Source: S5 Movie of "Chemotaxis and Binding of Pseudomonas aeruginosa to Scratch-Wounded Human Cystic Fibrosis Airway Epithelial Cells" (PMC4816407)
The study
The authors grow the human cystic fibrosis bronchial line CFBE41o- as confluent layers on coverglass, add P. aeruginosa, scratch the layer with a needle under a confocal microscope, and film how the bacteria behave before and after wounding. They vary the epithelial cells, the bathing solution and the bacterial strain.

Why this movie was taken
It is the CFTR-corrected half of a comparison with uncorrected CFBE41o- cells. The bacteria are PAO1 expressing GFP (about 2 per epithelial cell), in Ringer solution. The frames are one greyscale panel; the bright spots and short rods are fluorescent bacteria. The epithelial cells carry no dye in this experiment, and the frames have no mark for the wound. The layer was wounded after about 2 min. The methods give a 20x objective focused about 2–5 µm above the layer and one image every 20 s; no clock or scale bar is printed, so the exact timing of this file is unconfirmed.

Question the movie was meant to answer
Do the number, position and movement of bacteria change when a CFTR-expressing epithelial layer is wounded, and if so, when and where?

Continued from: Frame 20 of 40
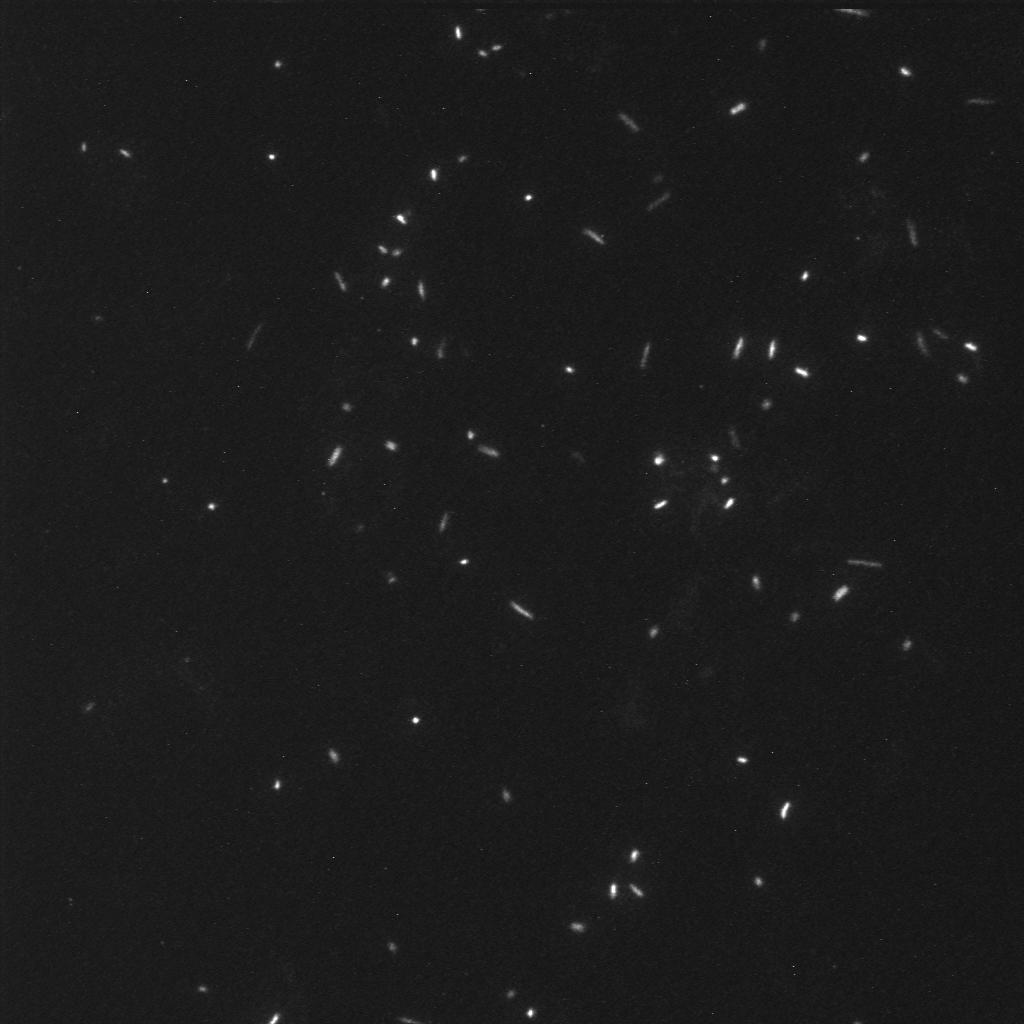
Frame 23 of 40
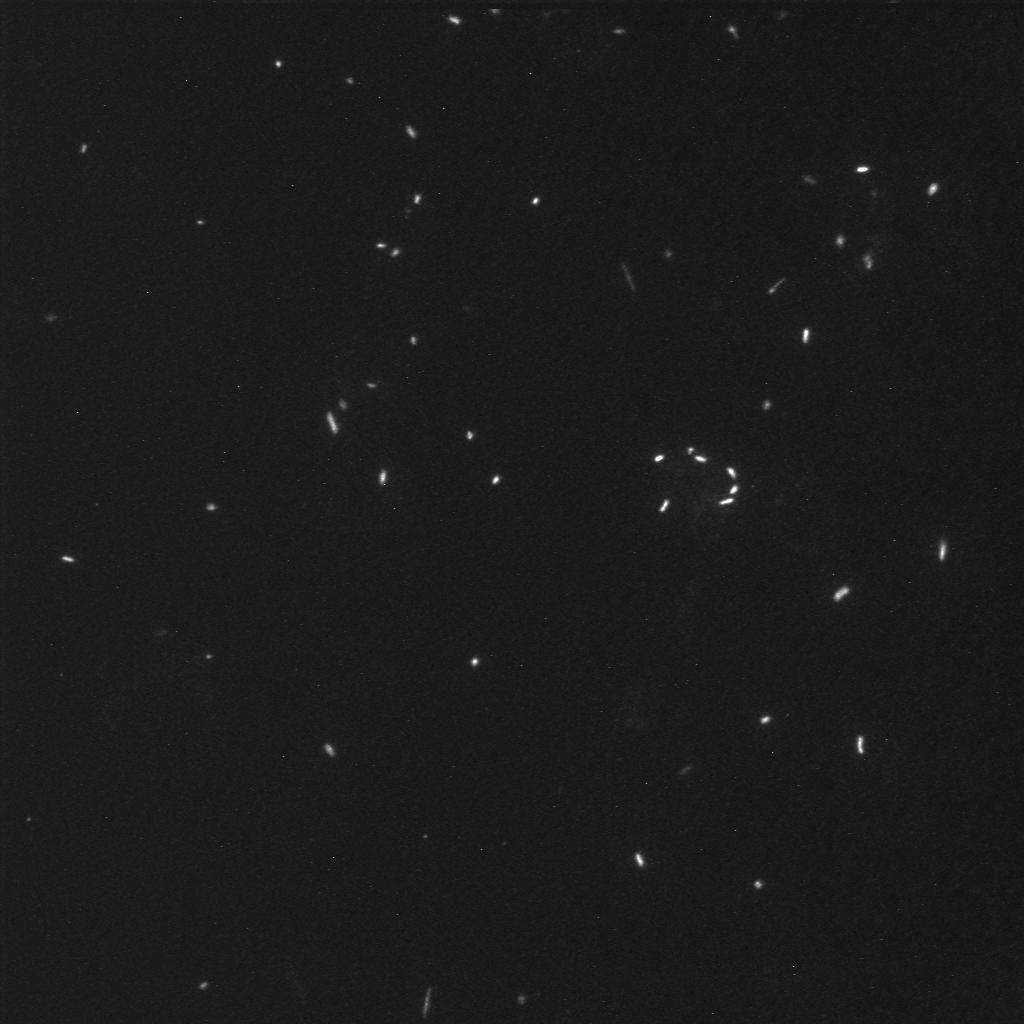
The swimmers are leaving most of the layer while one site keeps its bacteria, so the response has narrowed to something about the size of a single epithelial cell. GFP-expressing cells in focus have fallen by more than a third over roughly a minute, fastest at the start and more slowly in each later interval, and few streaks remain. A slowing loss fits attractant gradients running down and swimmers spreading back into the fluid. Yet at the second group the bacteria rose from about five to seven or eight and now form an open ring.

Two rods at the ring's lower ends have kept their places since the last note while changing angle, as tethered cells could. The others along its upper and inner-facing arc have rearranged, and one swimmer crossed the middle before the ring formed. Bacteria are therefore probably exchanging along the edge of one damaged or rounded cell, around a few held ones, which corrects my last reading that this site now held swimmers only briefly.

The isolated rod, the close pair and several sparse-side cells have not moved, so refocusing is an unlikely cause of the thinning.

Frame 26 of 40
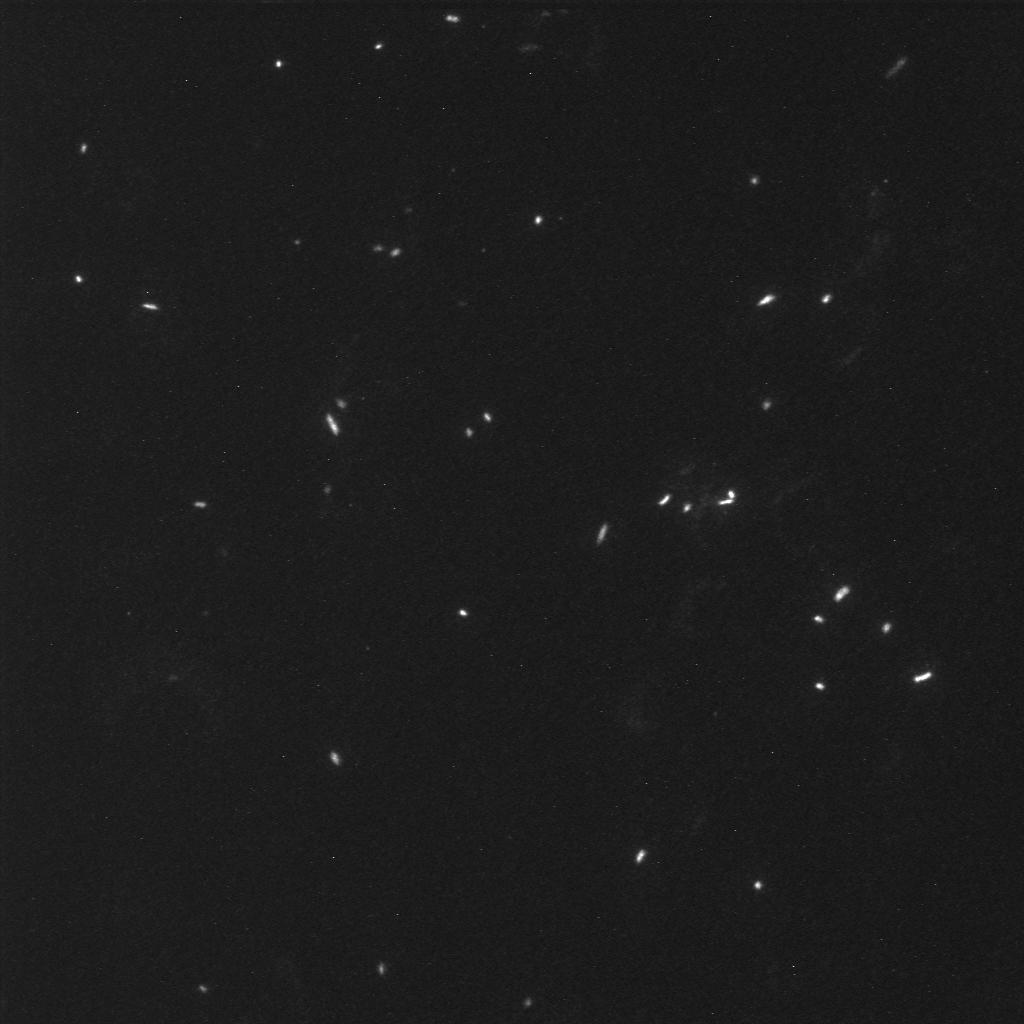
The bacteria are now leaving their last gathering site too, while a small held population stays. The ring of seven or eight GFP-expressing cells first bunched inward, then thinned to about four. The two rods at its lower ends remain, one still swivelling, as does a cell beside the other rod, though this third could be a replacement. The arc between them has gone, so bacteria were visiting this probable cell remnant rather than forming a lasting lining. Any attractant there is probably nearly spent, leaving mainly attachment.

The total is about a quarter lower and few streaks remain. Several sharp cells can now be followed, shifting about a body length per frame toward the upper side and, below the group, outward. That is far slower than swimming: pilus-driven twitching or gentle fluid drift would fit, and the partly shared direction favours drift.

The isolated rod, the rod beyond the group and several sparse-side cells stay fixed, so the focal plane has probably held.

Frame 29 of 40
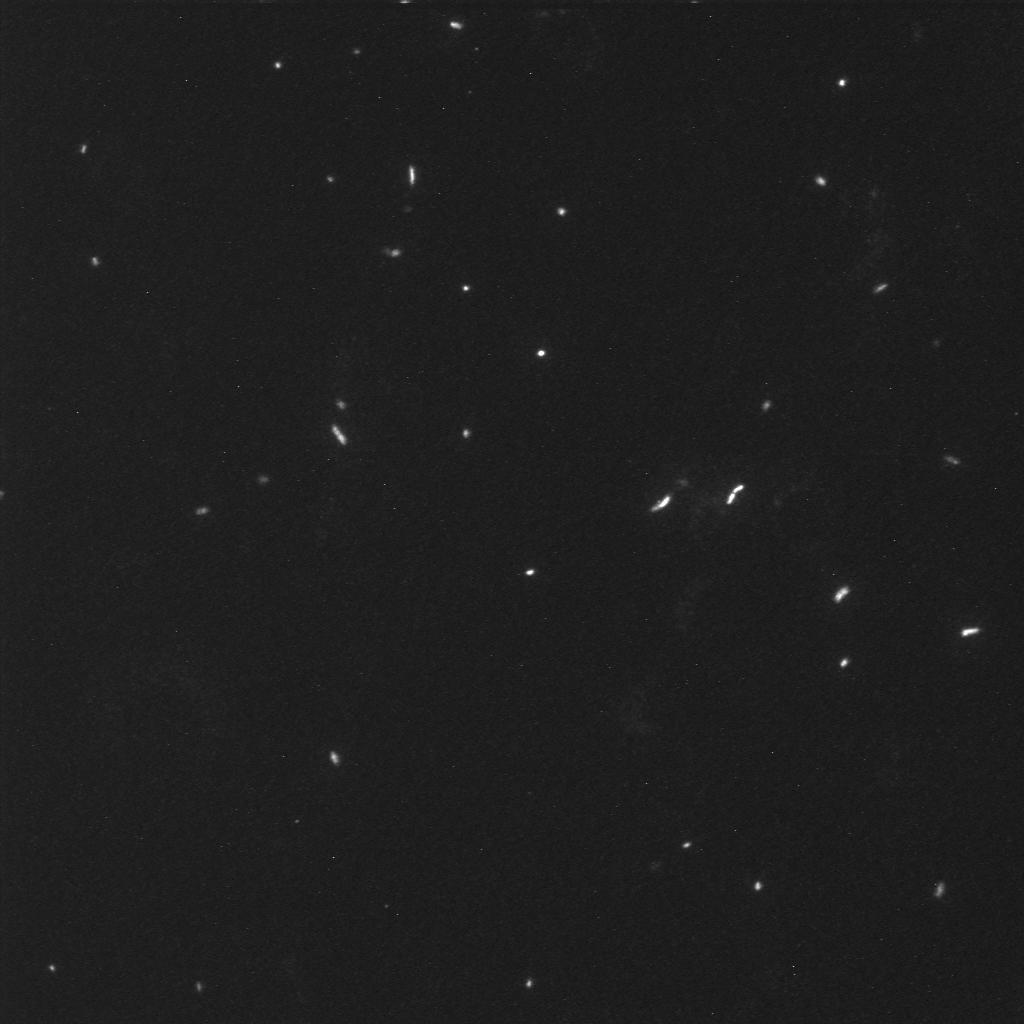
Swimming recruitment is close to exhausted, leaving a held minority and a set of bacteria carried passively over the layer. The number of GFP-expressing cells in focus is about the same as at the last note, near the level before the surge, with few streaks.

At least six well-separated bacteria can be followed stepping about a body length per frame, all upward and outward. Pilus-driven twitching would send cells in different directions, so this strengthens the case for slow fluid drift carrying bacteria that are barely swimming. Several cells between them stay fixed, including the rod beyond the group, so the stage is not moving.

At the last gathering site, two visitors appeared along the upper side and then left or faded, so some exchange continues. The left rod stays but now looks longer, perhaps with a second cell beside it. The right rod and its neighbour have remained together throughout while swivelling into an end-to-end pair. The neighbour is probably held too, though what anchors them is unseen.

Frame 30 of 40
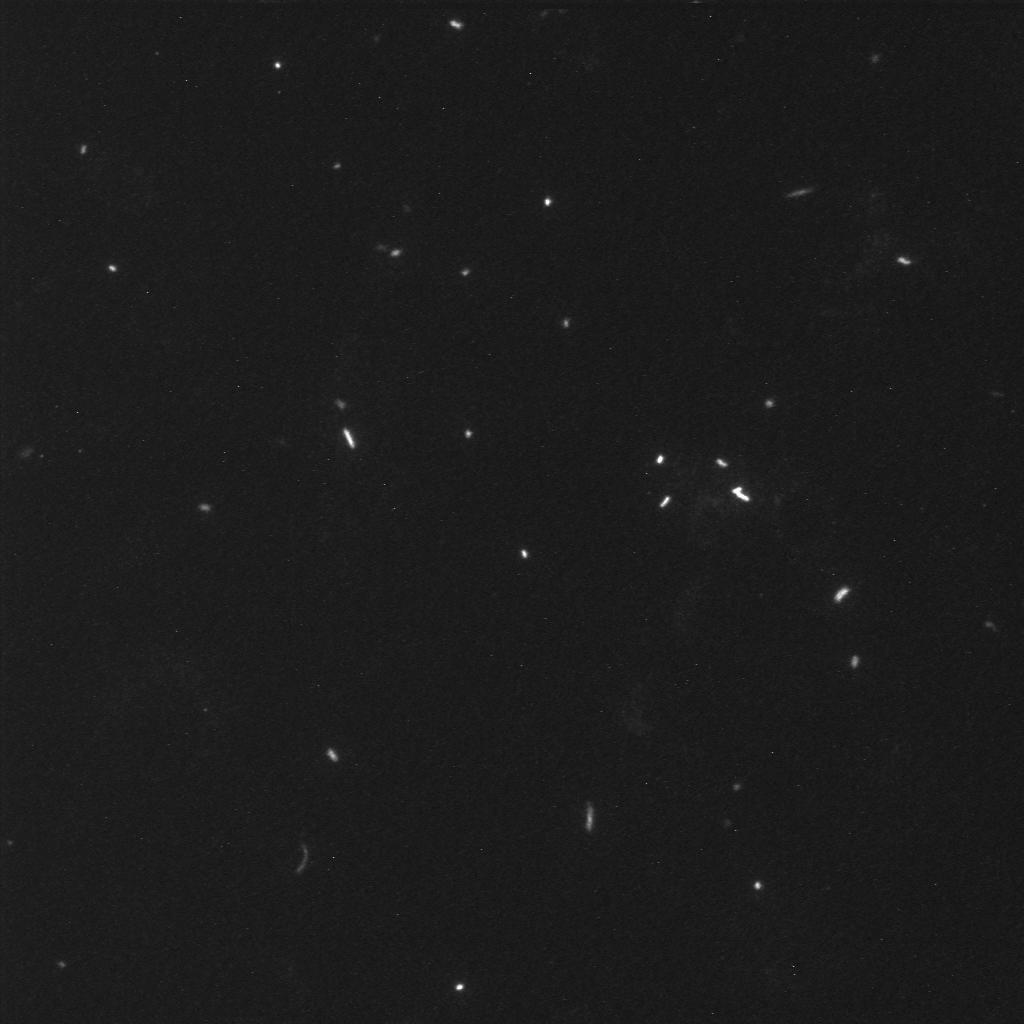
The layer remains in its late state, with only slight renewed traffic at the last gathering site. The number of GFP-expressing cells in focus is about the same or slightly lower, and only three faint streaks show swimming. At the site, two short cells now sit above the held ones, while the left rod has shortened again. Its apparent second cell was therefore probably a visitor, and may be one of these two. The right-hand pair stays in contact but has swivelled into a bent arrangement, as loosely tethered cells could. Two arrivals fit a weak residual attractant, or chance encounters, better than new recruitment.

Elsewhere the bacteria that can be followed have again stepped upward or outward, mostly by about half to one and a half rod lengths. Their paths are not parallel, but nearly all share the same general heading, so slow drift still explains the movement, with Brownian jostling and different flow speeds adding the spread. The rod beyond the group and several sparse-side cells remain fixed, so attachment still outlasts gathering.

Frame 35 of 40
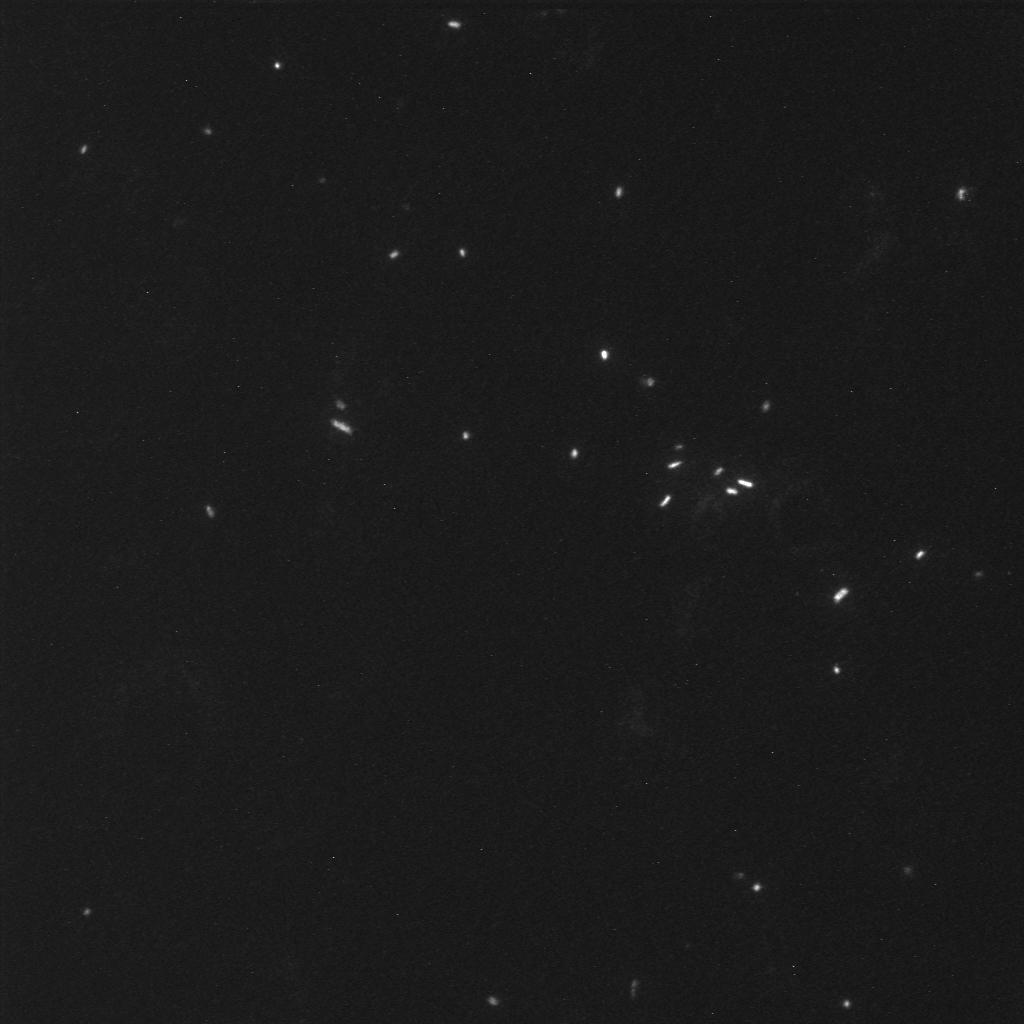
The bacteria are still sparse, but the last gathering site keeps taking in a few visitors around its held cells. The total in focus is about the same, while the site dipped to about four GFP-expressing cells and then returned to six or seven, arranged again in a loose arc. Different cells occupy its upper side each time, so weak recruitment or brief trapping probably persists rather than renewed gathering. The left rod kept its place and angle; the right pair swivelled in every frame and has now separated slightly, suggesting individual tethers rather than cells stuck together.

Elsewhere, at least three bacteria moved steadily upward and outward across all five intervals, at different speeds. Movement this sustained keeps drift as the main explanation over jostling; slower flow nearer the layer could explain the speeds. One cell heading toward the site slowed and nearly stopped short of it, perhaps by weak surface contact.

The isolated rod swivels in place, and the rod beyond the group stays fixed.

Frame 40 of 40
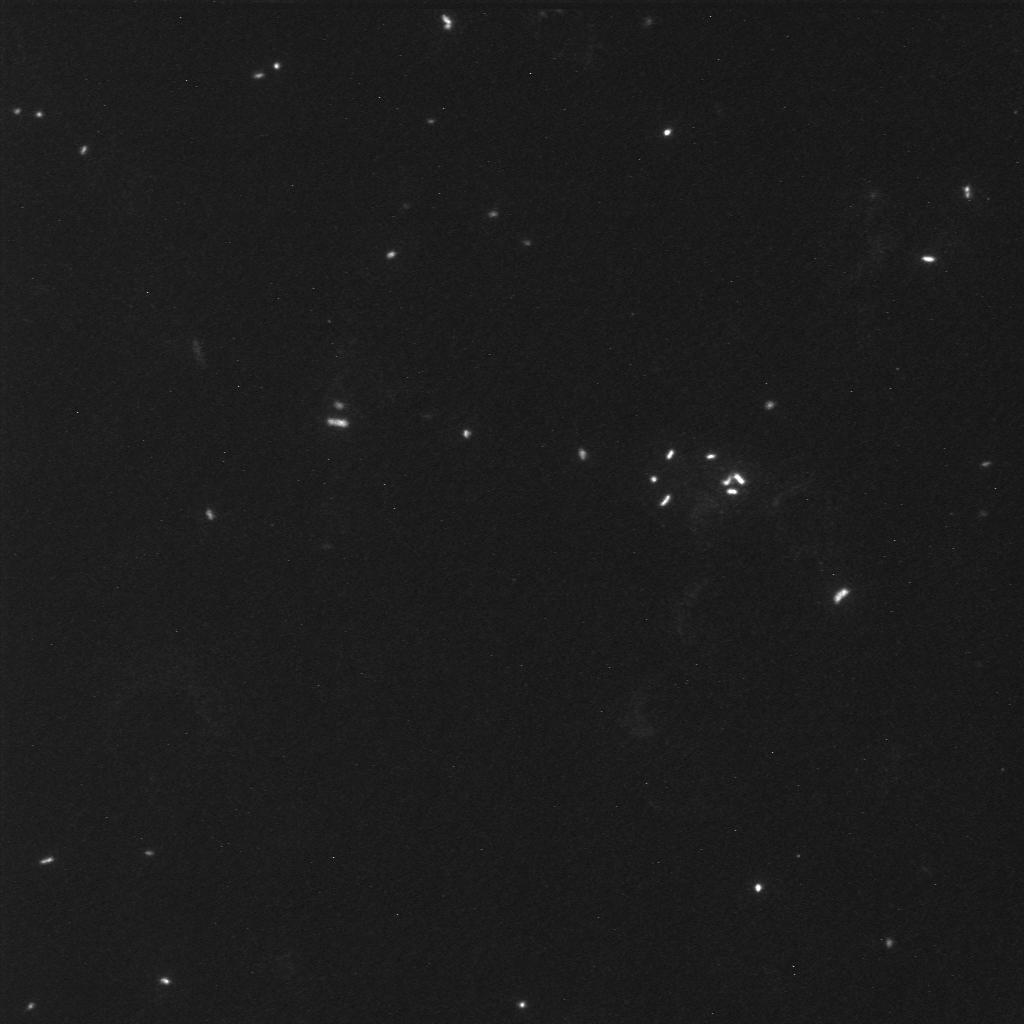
The layer ends the movie with sparse traffic and one small site still receiving bacteria. That site fluctuated between about five and eight GFP-expressing cells: several bunched tightly around the right pair, then spread into a loose arc. The left rod never moved and the right pair stayed while others exchanged, so my earlier reading that this site was nearly spent was premature. A trace of attractant or local trapping probably remains.

Elsewhere, four well-separated bacteria barely rose for one interval, then all jumped upward together, while attached cells stayed still. That synchrony makes bulk fluid flow the clear cause of their drift. The cell that slowed near the site has now hardly moved for four intervals, which supports surface capture.

Overall, swimmers gathered within tens of seconds of the probable wounding time, crowded shifting sites, then mostly dispersed within minutes, leaving few held. Whether CFTR limited this requires the uncorrected layer for comparison.

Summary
Unlabelled CFTR-corrected airway cells form the sheet beneath motile PAO1, whose chemoreceptors bias swimming toward nutrients. At the stated 20 s per frame (unconfirmed), about 30 to 40 GFP-expressing bacteria were in focus through frame 6, most changing place between frames. Between frames 4 and 5 (about 80 s) the faint background over the middle changed in one step and kept its new pattern, leaving a broken line and a diffuse patch, probably torn-cell remnants from the scratch. Bacteria surged two frames later, reaching about 150 by frame 8 and a peak of roughly 260 to 280 at frame 12 (about 3.7 min). Division is too slow for this, so swimmers entered the focal slice. Clusters mostly formed and dissolved within one or two frames, which fits chemotaxis toward short-lived solute gradients from damaged cells, though leakage was unseen. Numbers fell from frame 13 onward and were near the starting level by about frame 29, probably because gradients flattened. Until the end (13 min), sparse bacteria were held, drifting or visiting one site about the size of an epithelial cell.

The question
Yes for change, less so for place. Number, position and movement all changed after the probable wounding at frames 4 to 5: a rapid, uneven rise with many streaking swimmers (frames 7 to 12), shifting clusters with slow decline (13 to 15), faster dispersal (16 to 23), then one persistent site among sparse cells. "Where" is partly answered: bacteria were about twice as common as expected near the new traces during the early rise, and later lined the broken line and the diffuse patch. Without a cell stain the exact wound edge stays uncertain. In the S1 film, with stained cells, bacteria crowd the cleared area and its margin. Flow or refocusing could have contributed, but held bacteria stayed in place, and the S10 film of the receptor mutant ΔpctABC shows no comparable massing after an obvious wound. CFTR's role cannot be judged from one film of each kind. In the uncorrected S4 film numbers peaked similarly, at just under 300 but earlier (frame 9), and bacteria packed more densely and lastingly on one cell remnant; replicates are needed to know whether CFTR explains this.

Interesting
1. Swimming itself may have switched on. About one bacterium in fifteen drew a streak before the rise, over a quarter near the peak and about one in twenty at frame 23. Leaked nutrients might energise bacteria starved in Ringer, or active swimmers might simply have been recruited. Moderate confidence in the change, low in the cause. Test: high-speed tracking after adding cell lysate to unwounded layers, with chemotaxis mutants.

2. One cell-sized site kept exchanging visitors around a few held rods until the end, beside a diffuse centre that appeared when the layer changed. It is probably a damaged or dying cell, though a local trap is possible. High confidence in persistence, low to moderate in identity. Test: propidium iodide and membrane dye, comparing non-chemotactic and pilus mutants.

3. Attachment and gathering seem only partly linked. At least two bright spots kept almost the same places from frame 1 to frame 40, before and after wounding, whereas a rod away from the clusters first appeared as the layer changed and held its angle from about frame 9 onward. Holding may depend on scattered adhesive spots, some perhaps newly exposed. Moderate confidence; some spots could be debris. Test: flow washing, surface stains, and pilus and flagellar mutants.

